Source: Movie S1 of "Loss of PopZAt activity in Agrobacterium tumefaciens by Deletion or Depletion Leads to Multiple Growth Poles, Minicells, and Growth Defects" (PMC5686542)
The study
A. tumefaciens is a rod-shaped bacterium that grows by adding peptidoglycan at one pole only, the growth pole; the other, old pole is inert. After division, new growth poles form at the ends created by division. Earlier work placed PopZ at the growth pole. The authors delete or deplete PopZ, and delete its individual domains, to learn what it does in the cell cycle.

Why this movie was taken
It follows live cells of the deletion strain (ΔpopZ), in which the popZ coding sequence has been removed from the circular chromosome. Cells are in LB medium in a microfluidic chamber with a 0.7 µm ceiling, on a DeltaVision microscope. Single panel, grey-scale transmitted-light view (probably phase contrast; not stated for this movie), with no fluorescent marker. The methods give one image every 10 min; no clock or scale bar is visible in the two frames seen. The bright line at the top edge is not explained in the paper.

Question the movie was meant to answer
How do cells without PopZ grow and divide over time, and what shapes do they and their descendants take?

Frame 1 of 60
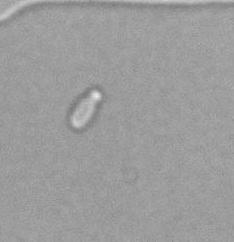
A single *Agrobacterium tumefaciens* cell lacking PopZ is about to found a lineage. In normal cells of this species, peptidoglycan synthases insert new wall at one growth pole while the old pole stays inert. Growth machinery then shifts to midcell, where FtsZ and its partners build the septum, and the ends made by division become new growth poles. PopZ sits at the growth pole in earlier work. In the related *Caulobacter*, PopZ forms a polar scaffold that anchors the chromosome's centromere region, so its loss here could disturb growth, chromosome segregation or placement of the division site. The movie tests what happens to cell shape and division over generations.

The cell is now a short, stout rod, already asymmetric: a broad body tapers at one end to a narrow, knob-like tip with a slight waist below it. That tip may be a growth pole, or a small compartment being pinched off close to the end, as an off-centre division would produce; one frame cannot decide, and the tip's extra brightness may be optical. No constriction is evident at midcell. With no marker, neither DNA nor division proteins can be seen, so which end is growing must come from watching which one extends.

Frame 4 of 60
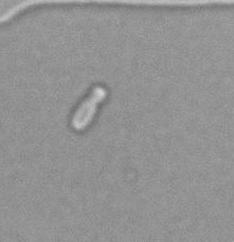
The cell is growing from its narrow end, which supports reading the knob as the growth pole. Over these three intervals, about 30 min at the stated rate, the knob has steadily enlarged and pushed outward, becoming a rounder, wider cap, while the broad body and its opposite end have kept nearly the same outline. The whole cell is longer by only about a tenth. The simplest explanation is that peptidoglycan synthases are still inserting wall at one pole, with turgor inflating the new cap, so in this cell PopZ is not strictly needed to confine growth to a single end.

The waist has stayed at the junction between old body and new cap, rather than appearing at midcell. It is probably the boundary between inert older wall and newly made wall, but it could also be an early division site lying too near the growth pole. It has not clearly deepened, and no division has occurred.

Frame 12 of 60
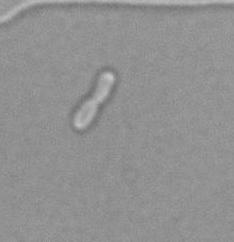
The cell has kept building from one pole, with no sign yet of division. Over about 80 min at the stated rate it lengthened by roughly a third, at a steady pace and nearly all of it beyond the waist: the cap became a slim arm about as long as the old body, which hardly changed size. Wall insertion is therefore still polar without PopZ, and no second growing end or branch has appeared.

The waist stayed at a fixed distance from the old pole and kept almost the same width throughout, so it only looks more like a midcell notch because the arm beyond it has filled out and lengthened. An active FtsZ ring should have narrowed it over this time. It is more likely a collar left where outgrowth began, at the boundary between old and new wall. This weakens my earlier idea of a division site misplaced near the growth pole, although a ring that has assembled without constricting could not be seen. Whether the cell has copied its chromosome is equally hidden.

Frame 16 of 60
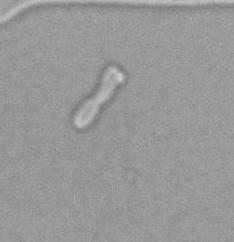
The growth pole is losing its narrow, rounded form and is now adding wall sideways instead of forward. Over about 40 min at the stated rate the cell lengthened by roughly a tenth, again beyond the waist, but most of this came in the first 20 min; extension then slowed sharply while the tip widened from a rounded cap into a blunt, lopsided head with one shoulder bulging sideways. Peptidoglycan insertion is probably spreading across the pole or concentrating off-axis, as might happen if PopZ normally helps keep the growth zone compact. This could be the start of a split into two growing ends, but no separate branch exists yet, and a simple swelling or a bend in growth direction would look similar.

The waist is still as wide as before and still at the same distance from the old pole, so nothing yet suggests constriction there. That supports reading it as a collar left by early outgrowth.

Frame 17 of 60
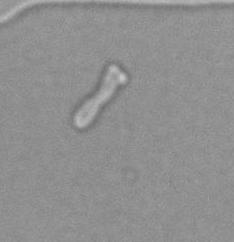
The growth pole now seems to be dividing its growth between two sites. In this single interval, about 10 min at the stated rate, the sideways shoulder became a small, distinct knob, while the original tip narrowed to its own point, leaving a flattened or slightly dipped edge between them. This favours tip splitting over the simple swelling or bend I considered before, although the lobes are still short and either could stop growing. Peptidoglycan synthases have probably separated into two patches, with less wall inserted between them. That would fit a role for PopZ in holding the growth machinery as one cluster at the pole, but without a marker the patches are inferred from shape alone. The knob's extra brightness may be optical.

The old pole and body are unchanged, so the altered growth remains confined to the new end. The neck has not deepened, so there is still no sign of division progressing.

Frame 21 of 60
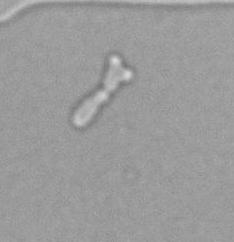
The cell is now dividing while its split growth pole keeps extending as two branches. Over about 40 min at the stated rate, the original tip and the side knob moved steadily apart, and the dip between them deepened into a clear Y. This confirms tip splitting: both sites keep inserting wall, which fits growth machinery that is no longer held as one polar cluster, though the machinery itself is unlabelled.

Septation was abrupt. The arm narrowed only faintly one interval ago, then pinched deeply, so FtsZ-driven constriction probably went from shallow to nearly complete within about 10 min. A thin bridge may still join the halves. The pinch lies in the newer arm, beyond the smooth neck, which further supports reading that neck as an outgrowth collar and not as the division site.

The cut lies a little beyond the middle, leaving a longer, tapered old-pole daughter and a shorter daughter with both branches, but the branched one is wide enough that the two have nearly equal area. Without PopZ this cell still divided its bulk about evenly, but whether each side holds a chromosome is unseen.

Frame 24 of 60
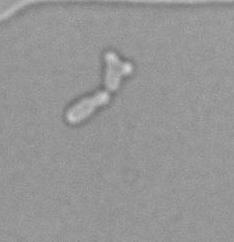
The two halves have become separate, or nearly separate, daughters. The deep pinch opened into a dark cleft within the first interval, about 10 min at the stated rate, and both facing ends rounded off. The daughters then swung progressively around that contact into a clear bend, so no stiff wall still spans it. FtsZ-driven septation has probably finished and hydrolases have cut the shared wall, although a last thread of envelope, or simple adhesion, may still hold them together.

Neither daughter has grown much since the cut: each is only about 4% longer. The old-pole daughter's narrow new end has become slightly fuller, which could be wall synthesis beginning at the division-made pole, but rounding of the septum would look similar. In the branched daughter the two split tips stopped moving apart as the cell divided, after doing so steadily before, so both have probably slowed together, much as a single growth pole does when growth shifts to new sites. It keeps both branches: division passed the misshapen pole to one daughter without repairing it. Whether each daughter has a chromosome will be hinted at only by continued growth.

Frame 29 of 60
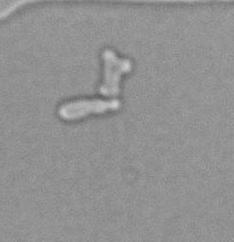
Both daughters are now growing from the ends made by division, so without PopZ these cells can still set up new growth poles there. Over about 50 min at the stated rate, the old-pole daughter lengthened by more than a quarter, first as a fuller arm and then, in the last intervals, as a narrow tip ending in a small knob. Its tip has slid past its sister at nearly a right angle, so the two are almost certainly separate.

The branched daughter lengthened by about a fifth, but it gained about as much area as its sister because its division-made end broadened, flared and then bulged at one corner. It is therefore growing as well as its sister, with more of the new wall going into width. Wall synthesis there is probably off-axis or spreading again, perhaps an early second split, although pressure from the sister could contribute. Its two older branches barely changed, so they are probably becoming inert, as a former growth pole normally does. Growth of both daughters makes a chromosome in each plausible: in other work, ΔpopZ cells left without a chromosome I centromere did not grow (PMC5553026). Inherited proteins could still sustain growth for a while.

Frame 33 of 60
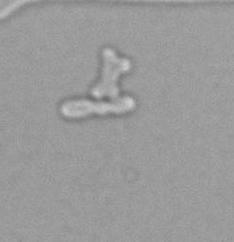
The branched daughter is splitting its new growth pole as well, so the defect has recurred at a pole made by division. Over about 40 min at the stated rate, the corner bulge became a distinct lobe pushing outward and sideways. A notch then opened between it and the other corner, clearest in the last two intervals. Wall synthesis has probably broken into two patches again, making this cell branched at both ends. Its sister lies against this end and may deflect growth, but the founder's pole split with no neighbour, so contact is not required. Its older branches have stayed the same size, supporting the idea that they are becoming inert.

The old-pole daughter lengthened steadily by about a fifth, almost all at its new end, where the small knob swelled into a broad, slightly upturned cap. The cap has not split. A waist remains behind it and another beside the old body, probably marks of successive outgrowths; neither has sharpened into a septum.

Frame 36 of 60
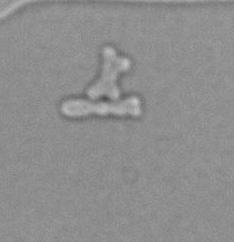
The old-pole daughter's growth pole now appears to be splitting too, so the defect has reached the new poles of both daughters. Over about 30 min at the stated rate, its rounded cap first widened and squared off, then in the last interval formed two corners with a shallow dip between them. The founder's pole followed the same order, widening before it split. Without PopZ, the zone of wall synthesis probably spreads across the pole until it breaks into separate patches, leaving the centre to lag. The lobes are still very short, and one could yet take over. This tip lies beyond the sister's contact, further weakening crowding as the cause.

The cell lengthened by less than a tenth, since some new wall now goes into width. Its two waists have not deepened into a septum.

The branched daughter's recent split is continuing: its outer lobe pushed further sideways and the notch opened wider, while its older branches barely changed.

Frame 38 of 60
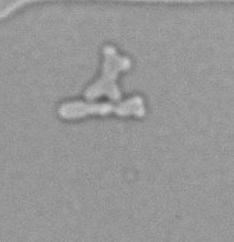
The old-pole daughter now appears to be starting division while its growth pole goes on splitting. Over about 20 min at the stated rate, the waist behind the split cap sharpened step by step into a narrow pinch, and the part beyond it tilted slightly. FtsZ-driven constriction is the likely cause. The sister's lobe presses close to this spot and could add to the indentation, but the cell also narrows on its far side, so contact alone is a poor explanation. My earlier reading of this waist as only an outgrowth mark now looks doubtful.

The cut would repeat the founder's pattern, leaving a longer old-pole cell and a shorter one carrying the forked tip. Without PopZ, constriction can probably proceed from a site off the middle, before the pole's shape is corrected.

The cell lengthened by about a tenth and both tip corners persist. In the branched daughter, the lobes of the recent split spread slightly further apart, while the older branches stayed inert.

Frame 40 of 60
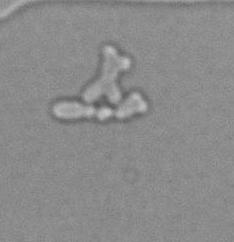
The old-pole daughter is dividing at two places in quick succession, cutting a tiny compartment out of its middle. Over about 20 min at the stated rate, the pinch behind the forked tip deepened into a nearly clear gap and the forked piece swung further out of line, so that septum has probably finished. A second constriction, faint at first, then formed on the old-pole side of the middle piece; it lags by roughly 20 min and a bridge still joins the two there. This corrects my frame 38 prediction of two products: the cell is making three, and the middle one is only about a sixth of the total length.

A second FtsZ ring, or one that re-formed beside the first, probably acted before the products could grow, so loss of PopZ seems to disturb both the number and position of divisions. The middle piece looks like a minicell and may lack a chromosome; in other work, 28% of ΔpopZ cells had no chromosome I centromere and such cells did not grow (PMC5553026). DNA is unseen here.

In the branched daughter, both recent lobes lengthened and the notch deepened, so both probably still insert wall.

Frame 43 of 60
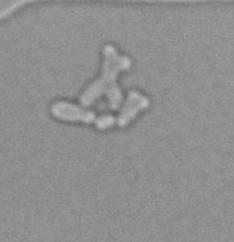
The old-pole daughter has completed, or nearly completed, its second cut, so its three products now behave as separate cells, and growth has resumed at division-made ends. Over about 30 min at the stated rate, the bridge between the old-pole cell and the middle piece persisted for one interval and then thinned, about 20 min after the forked side had parted. The chain bent progressively at both clefts and the middle piece shifted away from the branched cell, so little stiff wall probably spans either septum. The branched cell's two lobes kept lengthening toward the chain and probably pushed it outward, though the products' own growth and swing could contribute.

The forked cell extended a narrow tip from its division-made end while its fork hardly changed, as the founder's branches did after division. The old-pole cell's short arm became slightly fuller. The middle piece also lengthened modestly, by about a sixth; this slightly weakens my idea of an inert minicell, but inherited proteins or rounding of its ends could explain it without a chromosome.

The branched cell still shows no lasting constriction, so growth and division remain poorly coordinated between the sister lineages.

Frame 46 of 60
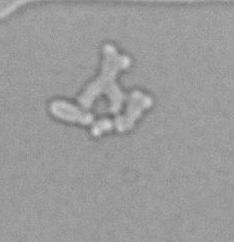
The small middle piece is now growing from one of its ends, so it is more active than a typical minicell. Over about 30 min at the stated rate, its end next to the old-pole cell narrowed and pushed outward past that cell's tip, becoming a small knob behind a slight waist, while its other end stayed blunt. Both ends came from division, yet only one is clearly extending, so polarity can probably still be set up without PopZ. This further weakens my minicell reading, although inherited synthases could drive such modest growth without a chromosome, and the waist could instead be an early constriction.

The forked cell's new end changed from a narrow tip into a broad, blunt head with a corner toward the middle piece. Earlier poles widened like this before splitting, so wall synthesis is probably spreading again, but no notch has opened. Its old fork barely changed. The old-pole cell's arm filled out slightly; the branched cell's lobes advanced little, and it shows no septum.

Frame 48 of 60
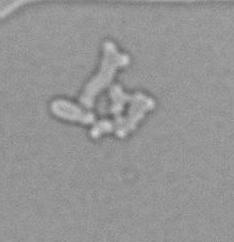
The branched cell has divided by cutting off one of its two newer lobes. Over about 20 min at the stated rate, a faint indentation formed at the base of the lobe facing the forked cell, then became a clear gap as the piece moved away. Septation at the junction, probably FtsZ-driven, is the simplest explanation; tearing by growing neighbours is less likely because the parent closed with a smooth side and kept its shape. Earlier cuts crossed a main arm and passed the fork on intact, whereas this one pruned a branch, so without PopZ a division plane can form at a branch base. The released piece is short and may lack a chromosome, and its side bulge now presses against the forked cell, where fusion cannot be inferred.

The forked cell's blunt new end now shows two corners, one a small knob, suggesting that it too is beginning to split. The middle piece and old-pole cell barely changed.

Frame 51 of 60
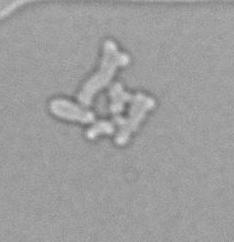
The forked cell's new pole is now clearly splitting, as I suspected from its two corners. Over about 30 min at the stated rate, one corner pushed out steadily as a rounded tip, lengthening the cell by roughly a tenth. The corner facing the released lobe became a separate short stub, with a notch between them. Wall synthesis has probably broken into two unequal patches, with the free tip more active, though crowding may also hold the stub back. Its older fork stayed the same, so this cell too is becoming branched at both ends.

The middle piece lengthened again, by perhaps a fifth, mostly at its knobbed end, and now arches like a short bent rod. Its waist has not sharpened, which favours outgrowth over early constriction. Such sustained growth makes a chromosome more plausible, but does not prove one.

The released lobe, the branched cell and the old-pole cell barely changed. The lobe's pause fits a piece without DNA, but 30 min is too short to judge.

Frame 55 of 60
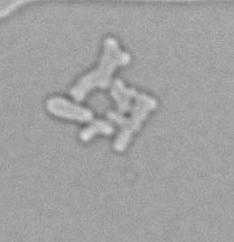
The branched cell appears to be setting up a growth pole on its flank, at or near the scar left when it cut off a lobe. That side stayed smooth at first, then over the last two intervals, about 20 min at the stated rate, it swelled into a blunt shoulder facing the released piece. Even an end made by lateral division can therefore probably recruit wall synthesis without PopZ, although a sharper bend as neighbours shift would add to the bulge.

The forked cell is now extending both tips of its recent split: the free tip advanced steadily, and the stub became a slender arm. This weakens my idea that crowding was holding the stub back. Its older fork stayed largely unchanged.

The middle piece lengthened again, by about a fifth, mainly at its outer end. The old-pole cell's knobbed arm filled out into a smoother rod with little added length. The released lobe swung and narrowed at its lower end but barely grew, still consistent with a piece lacking DNA. No new septum is evident.

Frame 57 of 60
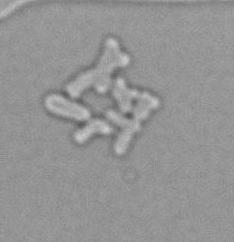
The forked cell now appears to be dividing around the base of its newer fork, separating its two sets of branches. Its outer side was nearly straight until the last interval, about 10 min at the stated rate, when it kinked and indented on the older-fork side of the junction. FtsZ-driven septation is the likely cause; buckling between neighbours could add to the kink but would not readily narrow the cell. A second, weaker indentation lies where the free tip joins the slender arm, so a double division like the old-pole daughter's may be starting. Neither cut is clearly complete.

The branched cell's shoulder narrowed steadily into a distinct knob with a rounded tip. This strengthens the case for a flank growth pole near the division scar, since bending alone would not form a knob.

The middle piece extended again at its outer end, so its growth is sustained. The old-pole cell and released lobe mainly shifted position, with little growth.

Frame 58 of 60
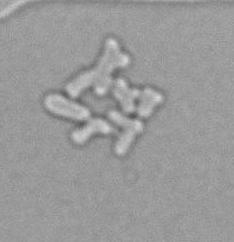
The forked cell has now split into two separate, or nearly separate, pieces, confirming the division suspected one interval ago. Within about 10 min at the stated rate, the kinked indentation became a continuous dark gap, the older-fork piece swung away, and both facing ends rounded off. FtsZ-driven septation has probably finished and hydrolases have split the shared wall, as abruptly as in the founder, though a thin envelope thread could remain.

One product is a short, stubby piece carrying the older fork. The other is a V whose two arms, the free tip and the slender arm, still meet at the new division-made corner. The weaker indentation between those arms has not become a gap, so a double division is not supported yet. Each piece again inherits a misshapen form, and whether each has a chromosome is unseen.

The released lobe's bulge has parted from the older-fork piece, showing that they were only touching, not fused. The middle piece's outer end became slightly fuller; the other cells barely changed.

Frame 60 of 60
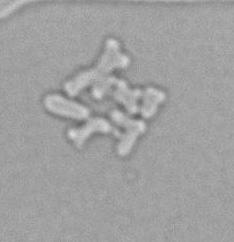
The middle piece is now splitting its growing outer end. Over about 20 min at the stated rate, its rounded head flared within one interval, then formed two corners, a knob and a pointed stub, with a shallow dip between them. Even this small product of a double division repeats widening then splitting, so my early minicell reading now looks wrong, although a chromosome remains unproven.

The branched cell's flank pole also appears to be splitting. Its knob persists while a second shoulder has pushed steadily toward the released lobe, leaving a notch between them. Contact with that lobe blurs the boundary and does not show fusion.

The V-shaped cell stayed joined, its slender arm a little fuller, and the old-pole cell and older-fork piece barely changed. Across the movie, ΔpopZ cells still establish growth poles and divide, but those poles repeatedly broaden and split, and divisions vary in number and place. PopZ probably helps keep wall synthesis in one cluster and coordinate division, although the machinery is unseen.

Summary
*A. tumefaciens* inserts wall at one pole, then constricts, and the ends made by division become new growth poles. Without PopZ, this cycle ran but lost its geometry. At 10 min per frame, the founder extended steadily from one end until about 130 min; extension then slowed as its pole broadened (150 min) and split in two (160 min), and it kept both tips as it divided into daughters of nearly equal area (200 min). Each daughter regrew from its division-made end, and those poles split too (about 320 and 350 min). Later divisions varied: the old-pole daughter cut itself into three by two closely spaced cuts about 20 min apart (370 to about 420 min), the branched daughter cut off one lobe (470 min), and the forked product divided beside its newer fork (560–570 min). By 590 min one cell had become six apparently separate cells, most of them branched or bent. PopZ probably keeps wall synthesis in one cluster and coordinates division, but the synthases, FtsZ and DNA were unlabelled.

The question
Cells without PopZ grow from poles, but those poles repeatedly widen and split, giving Y shapes, double forks, a V and short stubs. They divide at irregular places and sometimes twice in quick succession, so products often differ in size and inherit their parent's forks. The movie answers the shape question clearly: frames 16–21 show the first split and division, 33–43 its recurrence and the double division, and 48–60 the later shapes. It answers the growth and division question partly, because there is one lineage, late crowding and no wild-type comparison here. It cannot show the mechanism, nor whether odd-sized products lack chromosomes.

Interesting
1. Old forks stop growing. The founder's two tips moved apart steadily until it divided, then kept almost the same spacing to the end while the division-made end grew (frames 16–60). Both split tips may switch off together, as one former growth pole would. I am confident of the arrest, not its cause. Pulse labelling with fluorescent D-amino acids would test it.

2. Unequal fates after the double division. The tiny middle piece grew to about 2.7 times its length and split its pole, while the larger old-pole cell lengthened by only about a tenth and mainly filled out its arm (frames 40–60). In other work, ΔpopZ cells without a chromosome I centromere did not grow (PMC5553026), so the middle piece probably has a chromosome; chromosomes or synthases may have been shared unevenly. The difference is clear, but it is one case. A DNA or centromere label with FtsZ-GFP would test it.

3. A growth pole on a flank. The branched cell grew a knob near the scar of its lost lobe (frames 48–60), so any division site may recruit growth machinery. I am moderately sure, since crowding blurs the outline. Tracking a labelled septal protein and new wall in uncrowded cells would test it.

